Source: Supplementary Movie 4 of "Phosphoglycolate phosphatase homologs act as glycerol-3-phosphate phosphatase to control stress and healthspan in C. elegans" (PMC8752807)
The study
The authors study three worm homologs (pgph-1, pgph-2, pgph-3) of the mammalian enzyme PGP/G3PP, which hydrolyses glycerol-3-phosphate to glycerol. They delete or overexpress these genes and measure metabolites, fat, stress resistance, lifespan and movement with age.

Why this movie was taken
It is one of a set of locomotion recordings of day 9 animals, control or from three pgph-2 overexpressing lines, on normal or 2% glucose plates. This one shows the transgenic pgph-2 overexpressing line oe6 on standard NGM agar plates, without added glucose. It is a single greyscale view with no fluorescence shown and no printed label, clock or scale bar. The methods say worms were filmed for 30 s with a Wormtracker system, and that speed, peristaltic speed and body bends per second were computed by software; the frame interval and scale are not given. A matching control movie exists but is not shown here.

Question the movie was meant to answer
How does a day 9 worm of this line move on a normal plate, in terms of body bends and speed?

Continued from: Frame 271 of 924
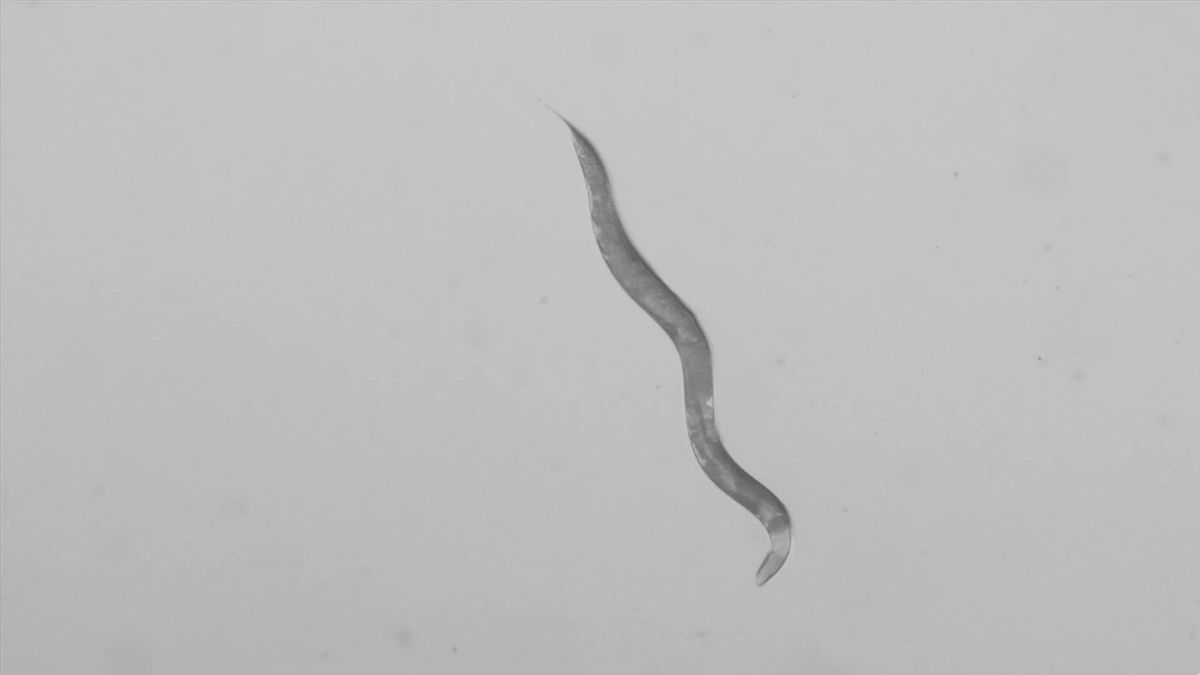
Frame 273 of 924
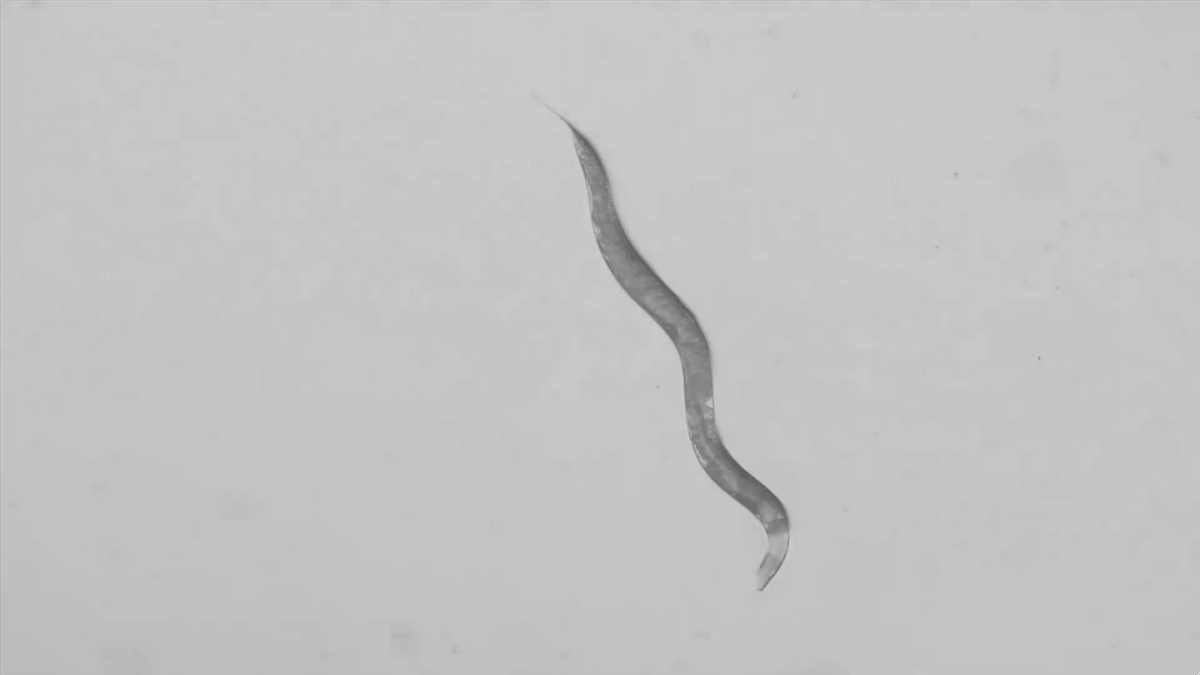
The worm's head curl now seems to be starting to open. The tip moves ahead by roughly an eighth of a body width, in the same direction as in the last step, and the outer side of the neck bend flattens very slightly. The trunk bends and the pale midbody patch hardly shift, so forward sliding alone, at the recent slower pace, would probably account for only about half of the tip's advance.

A second step the same way, this time without the image sharpening, makes a real change at the head more likely. Inner neck muscle has probably begun to relax while the opposite side takes up tension. That could be the start of a switch between dorsal and ventral drive, or only a small head wobble within the present bend. The head is still bent to the same side, and no reversal has occurred. The trunk probably keeps its existing contraction pattern because a new head bend would not yet have been relayed backward.

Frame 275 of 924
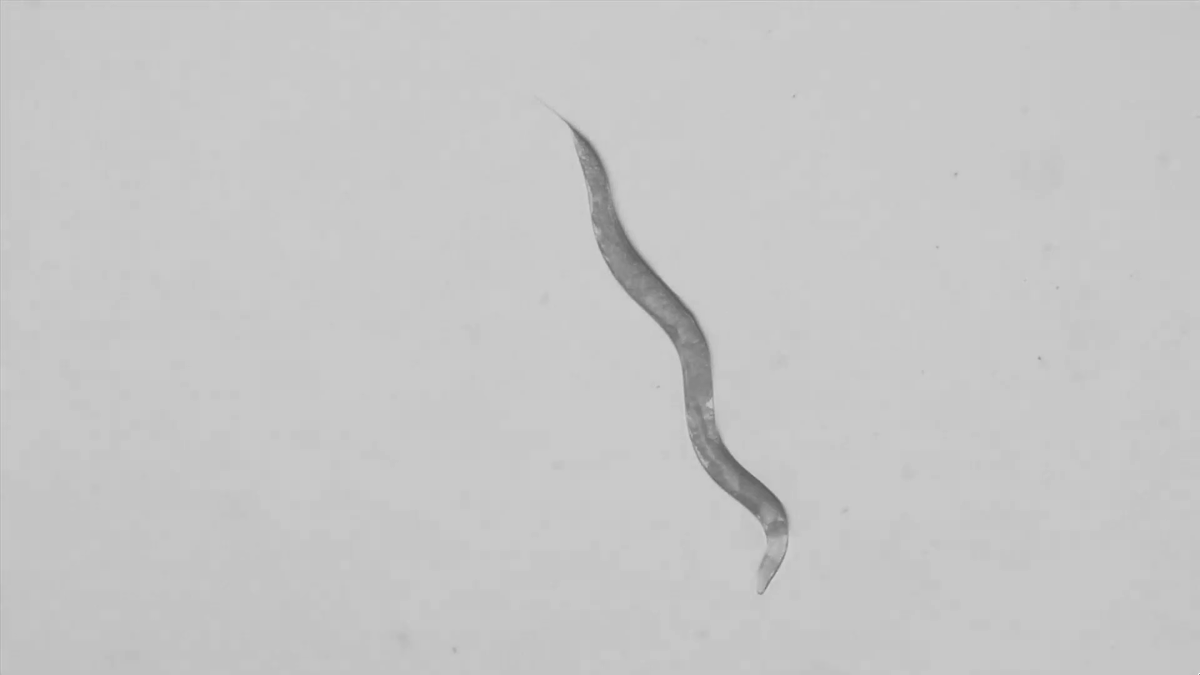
The worm continues the gradual opening of its head curl, with the tip moving ahead by roughly another tenth of a body width and the outer side of the neck bend easing very slightly. The trunk bends and the pale midbody patch stay almost in place, so some of the tip's advance is probably ordinary forward sliding.

A third small step in the same direction supports the earlier reading that the inner neck muscle is relaxing while the opposite side takes up tension, although each step is close to the limit of measurement. The head still curves clearly to the same side, so this remains a partial easing that could be a wobble rather than a dorsal-ventral switch, and no new bend has yet formed for the trunk to relay. The largest difference elsewhere is in the texture of the bare agar, which carries no information about the animal.

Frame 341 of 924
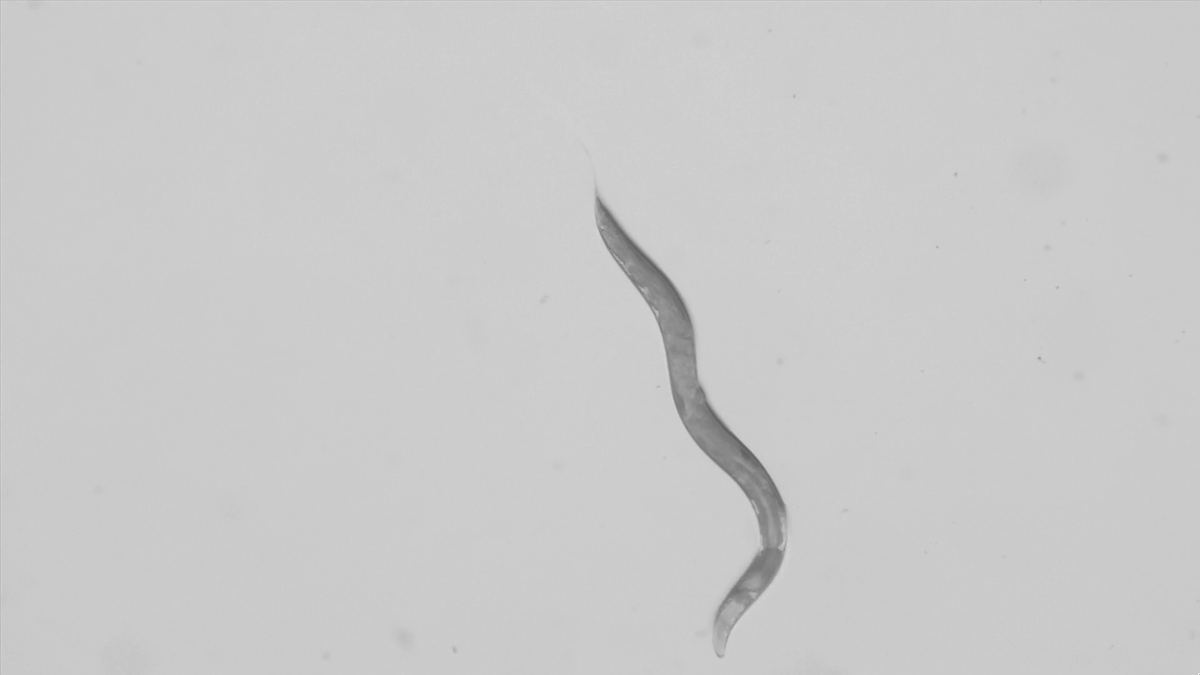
The worm keeps crawling forward, but its head stays on the same side for a long phase before switching. The curl tightens again, opens until the head is nearly straight with the neck, then sweeps back the same way, no deeper than its earlier peak, before the tip turns to the other side in the last step. The small opening steps seen before were therefore wobble within one bend. The final turn is quick, so opposing head and neck muscles probably exchanged drive fast, as in the previous cycle.

The probable vulva now bulges clearly, marking the ventral side. The head had thus been curling dorsally and is starting a ventral bend; the dorsal phase lasted about 3 s if the clip spans 30 s. The vulva passes from the outside of one bend to the inside of the next, so ventral muscle there has probably gone from relaxed to contracted as the wave ran backward.

The body advances about two body widths in roughly 2 s, only a little over half the early pace, slowest midway, with no reversal. The bends are shallower and drift backward more, by about a third of the wave's travel, so both weaker grip and slower bending may contribute.

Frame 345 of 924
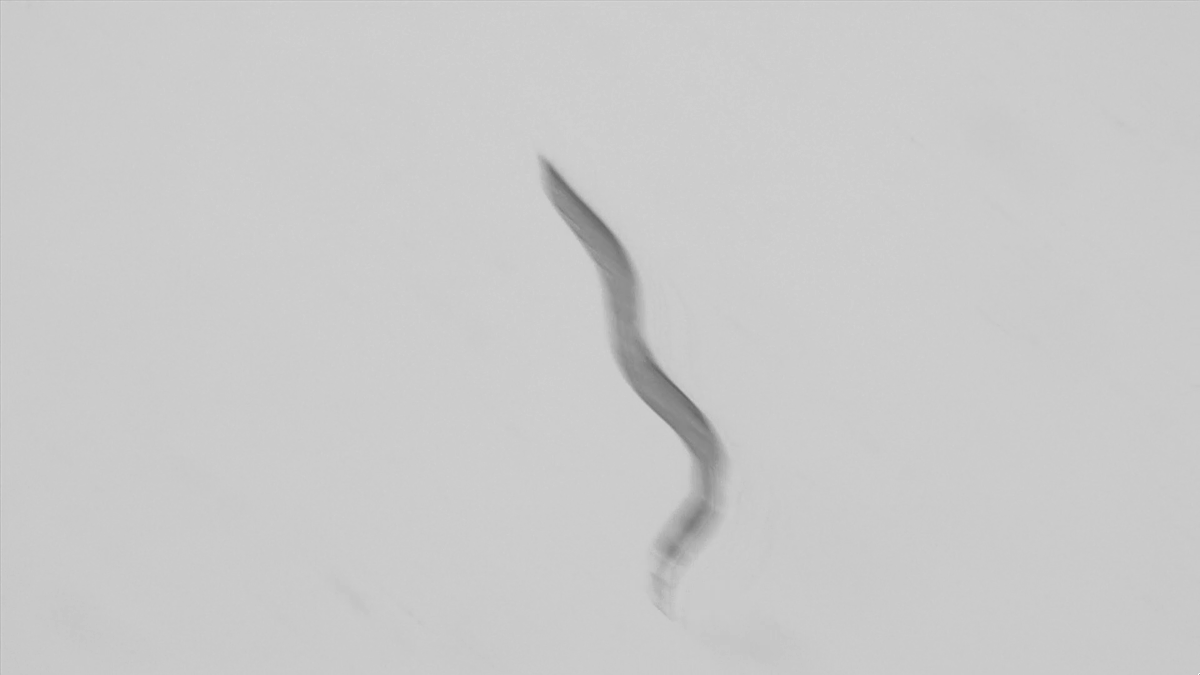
The worm keeps its crawling posture while the stage carries it, so this is not a reversal. Head, trunk and tail base all shift together by about two body widths toward the tail, and marks on the agar move the same way by a similar amount. The worm's own motion would also be far too slow: this takes four frames (about 0.13 s if the clip spans 30 s), whereas crawling covered a similar distance in about 2 s. The tracker is probably recentring the animal as its head nears the edge of view.

The paired bends are unchanged, so muscle on the inner side of each is probably still contracted, and any crawling step is hidden by the motion. Blur, not a tissue change, hides the vulva and the pharynx-intestine boundary.

Speed must now be measured against the agar. In C. elegans generally, vibration can trigger reversal through touch receptor neurons; none is evident here, but a response might come later.

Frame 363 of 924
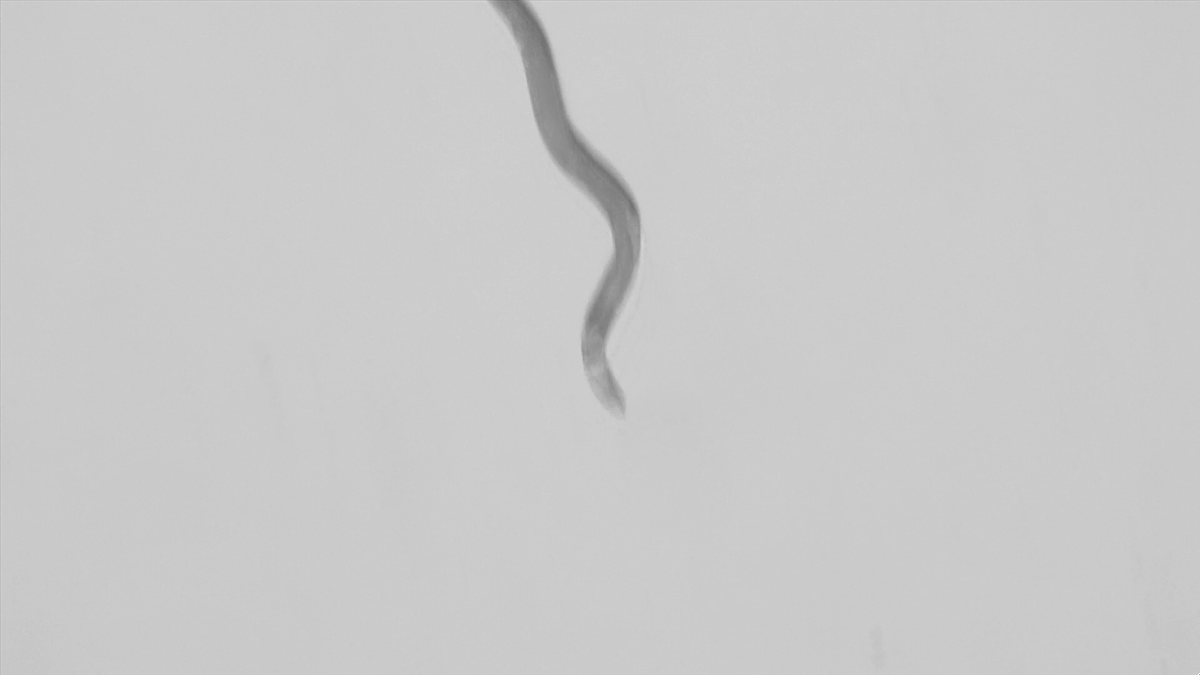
The worm keeps crawling forward and develops the head bend begun at its last switch. Measured against marks on the agar, the tip moves about one body width forward and toward the new side, leaving a distinct bend in the neck behind it. Neck muscle on the new inner side is probably still shortening while the opposite side relaxes. The vulva is too indistinct here to check the earlier reading that this is a ventral bend.

The large trunk bend stays almost fixed on the agar while the pale pharynx-intestine region slides forward by roughly a third to half a body width. Over about 0.6 s, if the clip spans 30 s, that is close to the recent, slower pace, so propulsion probably continues through the shift.

The tail leaves view because the stage shifts again, in pulses, so this is still not backward crawling. The bends keep passing backward along the body and the worm shows no reversal or obvious pause after the first shift, which weakens the idea of a delayed touch response to it; a response to the latest shift could still follow.

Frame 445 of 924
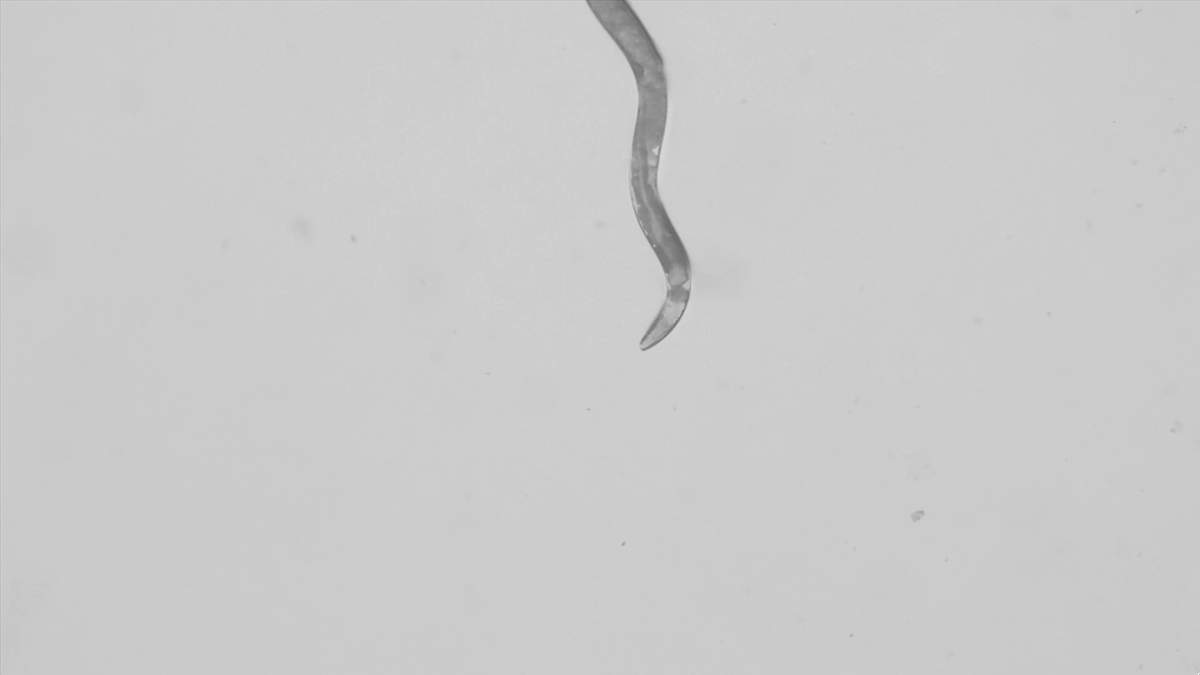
The worm's head circuit switches sides once, and the body keeps crawling forward. The head first bends further toward the side chosen at its last switch. The tip then swings back, hooks the opposite way, and the new bend spreads through the pharyngeal region into the neck. Drive to opposing muscles has probably reversed at the tip first and then progressively farther back. This comes roughly 2 s after the last switch if the clip spans 30 s, about half a cycle, so alternation is preserved.

With the stage at rest again, the anterior trunk slides forward by about 1.5 body widths in about 2.2 s, less than half the early pace, and is slowest around the side switch. The trunk bends flatten and drift backward over the agar by roughly half a body width, so the push may be shallower or slip more.

The worm shows no reversal after the latest stage shift, arguing against a clear touch response, although a mild slowing cannot be told from its ordinary change of pace. Its clearer internal pattern comes from sharper imaging; pale patches flanking a darker knot behind the head probably mark the pharynx-intestine junction.

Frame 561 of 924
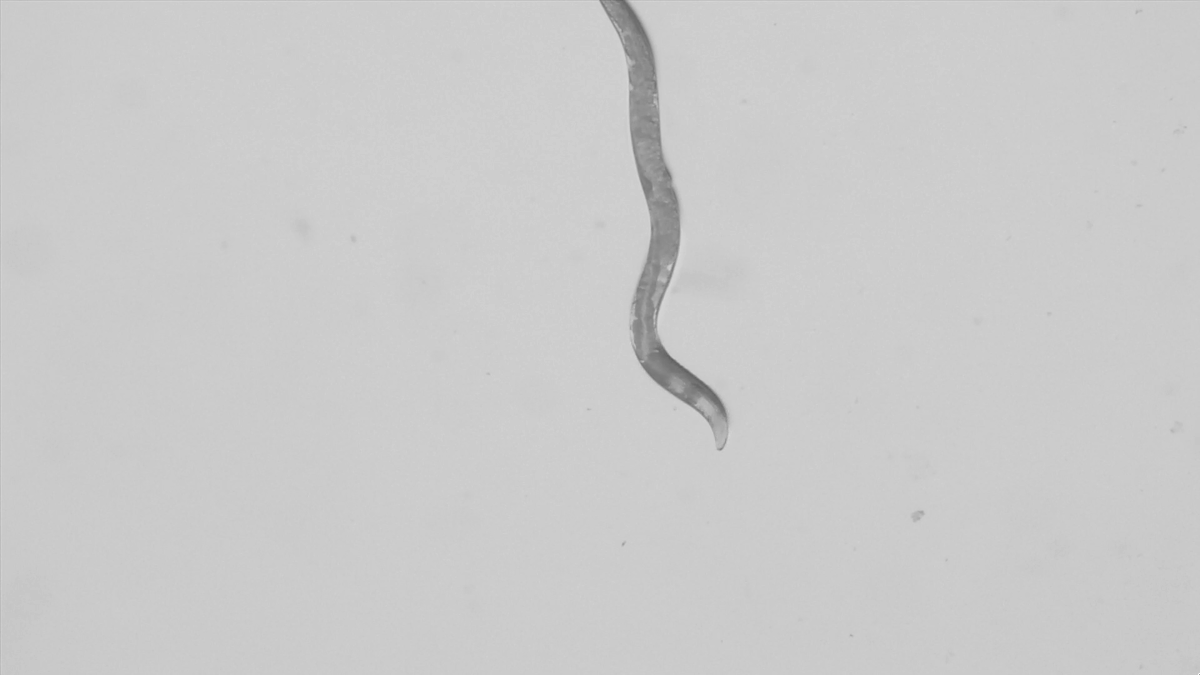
The worm's head circuit runs through two side switches while the body keeps crawling forward, without reversal. The head first deepens its existing bend, then opens and crosses slowly to the other side. It hooks sharply there, and in the last step the tip flicks back. The two switches are roughly 2.5 s apart (if the clip spans 30 s), so this half-cycle may be a little longer than earlier ones, though timing is coarse.

A small bulge that travels with the trunk is probably the vulva again, on the side toward which the head hooked. That supports the earlier dorsal-ventral assignment: drive probably passed from dorsal to ventral neck muscle, and is now returning to dorsal.

With the stage at rest, the vulva and pharynx-intestine region both advance about 3.5 body widths in 3.8 s, matching the slower recent pace. The former neck bend first drifts backward over the agar, then stays nearly fixed, while the bends behind it flatten. Shallow trunk bends could weaken thrust, but fatigue, ageing or a voluntary speed change cannot be separated here.

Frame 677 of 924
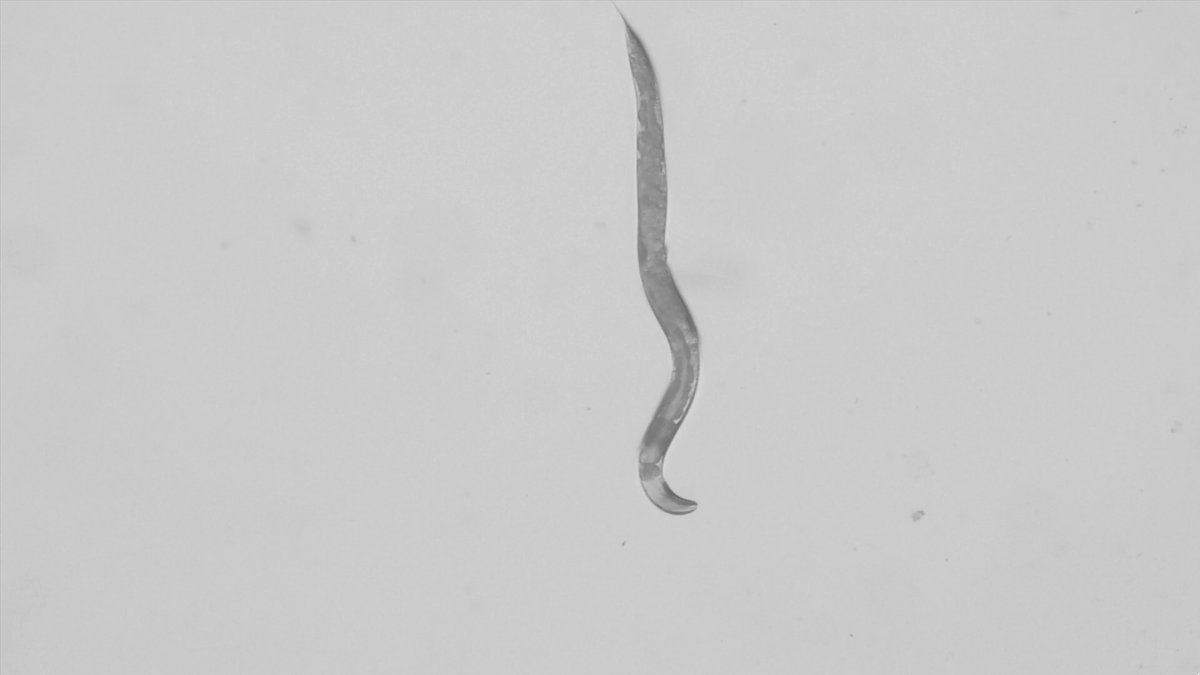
The worm keeps crawling forward without reversal, but its rhythm has probably slowed. The flick at the end of the last interval does become a dorsal head bend, away from the probable vulva. The head hooks, eases slightly, deepens again, then extends and crosses to a ventral hook. This dorsal phase lasts about 3 s if the clip spans 30 s. With the preceding half-cycle, that makes a cycle of more than 5 s, against about 4 s early on, so the earlier stable tempo did not last.

The dorsal bend passes back into the anterior trunk, and the vulva moves from outside one bend to inside the next, so ventral muscle there has probably become active. Relay therefore still works that far back, but the rear trunk is almost straight.

With the stage at rest, the midbody advances only about two body widths in 3.8 s, about a third of the early pace, while the trunk bends drift backward by about two. Roughly half of the wave's travel is thus lost to slip, perhaps because the rear bends weakly, though the cause cannot be separated here.

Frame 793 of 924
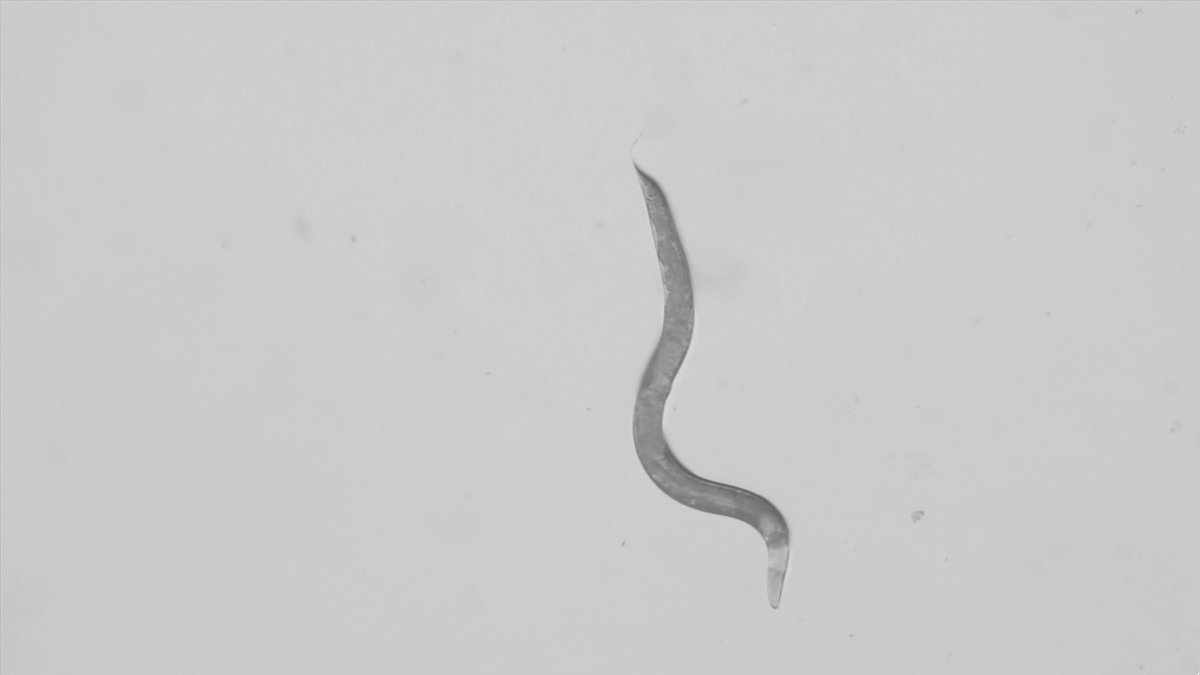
The worm crawls more strongly, and curvature returns to its rear trunk, so the weak rear bending noted last time was temporary. Its head first straightens from the ventral hook, then sweeps into a deep ventral bend and crosses to a dorsal one, which it still holds. The ventral phase lasts a little over 3 s if the clip spans 30 s, slightly longer than the preceding dorsal phase, so thrust has recovered although the head rhythm has not quickened.

The vulva crosses from the outside of the rear bend to the inside of the new ventral one, so ventral muscle there has probably lengthened and then contracted as the wave passed. The vulva and tail base both advance about four body widths in 3.8 s. Progress is slow at first, about one width per 0.6 s in the middle, then slow again. Trunk bends drift backward early, losing about 40% of the wave's travel, but stay nearly fixed once the deep bend forms, so deeper curvature probably grips the agar better. Such recovery argues against steady fatigue; the final slowing is unexplained, and no reversal occurs.

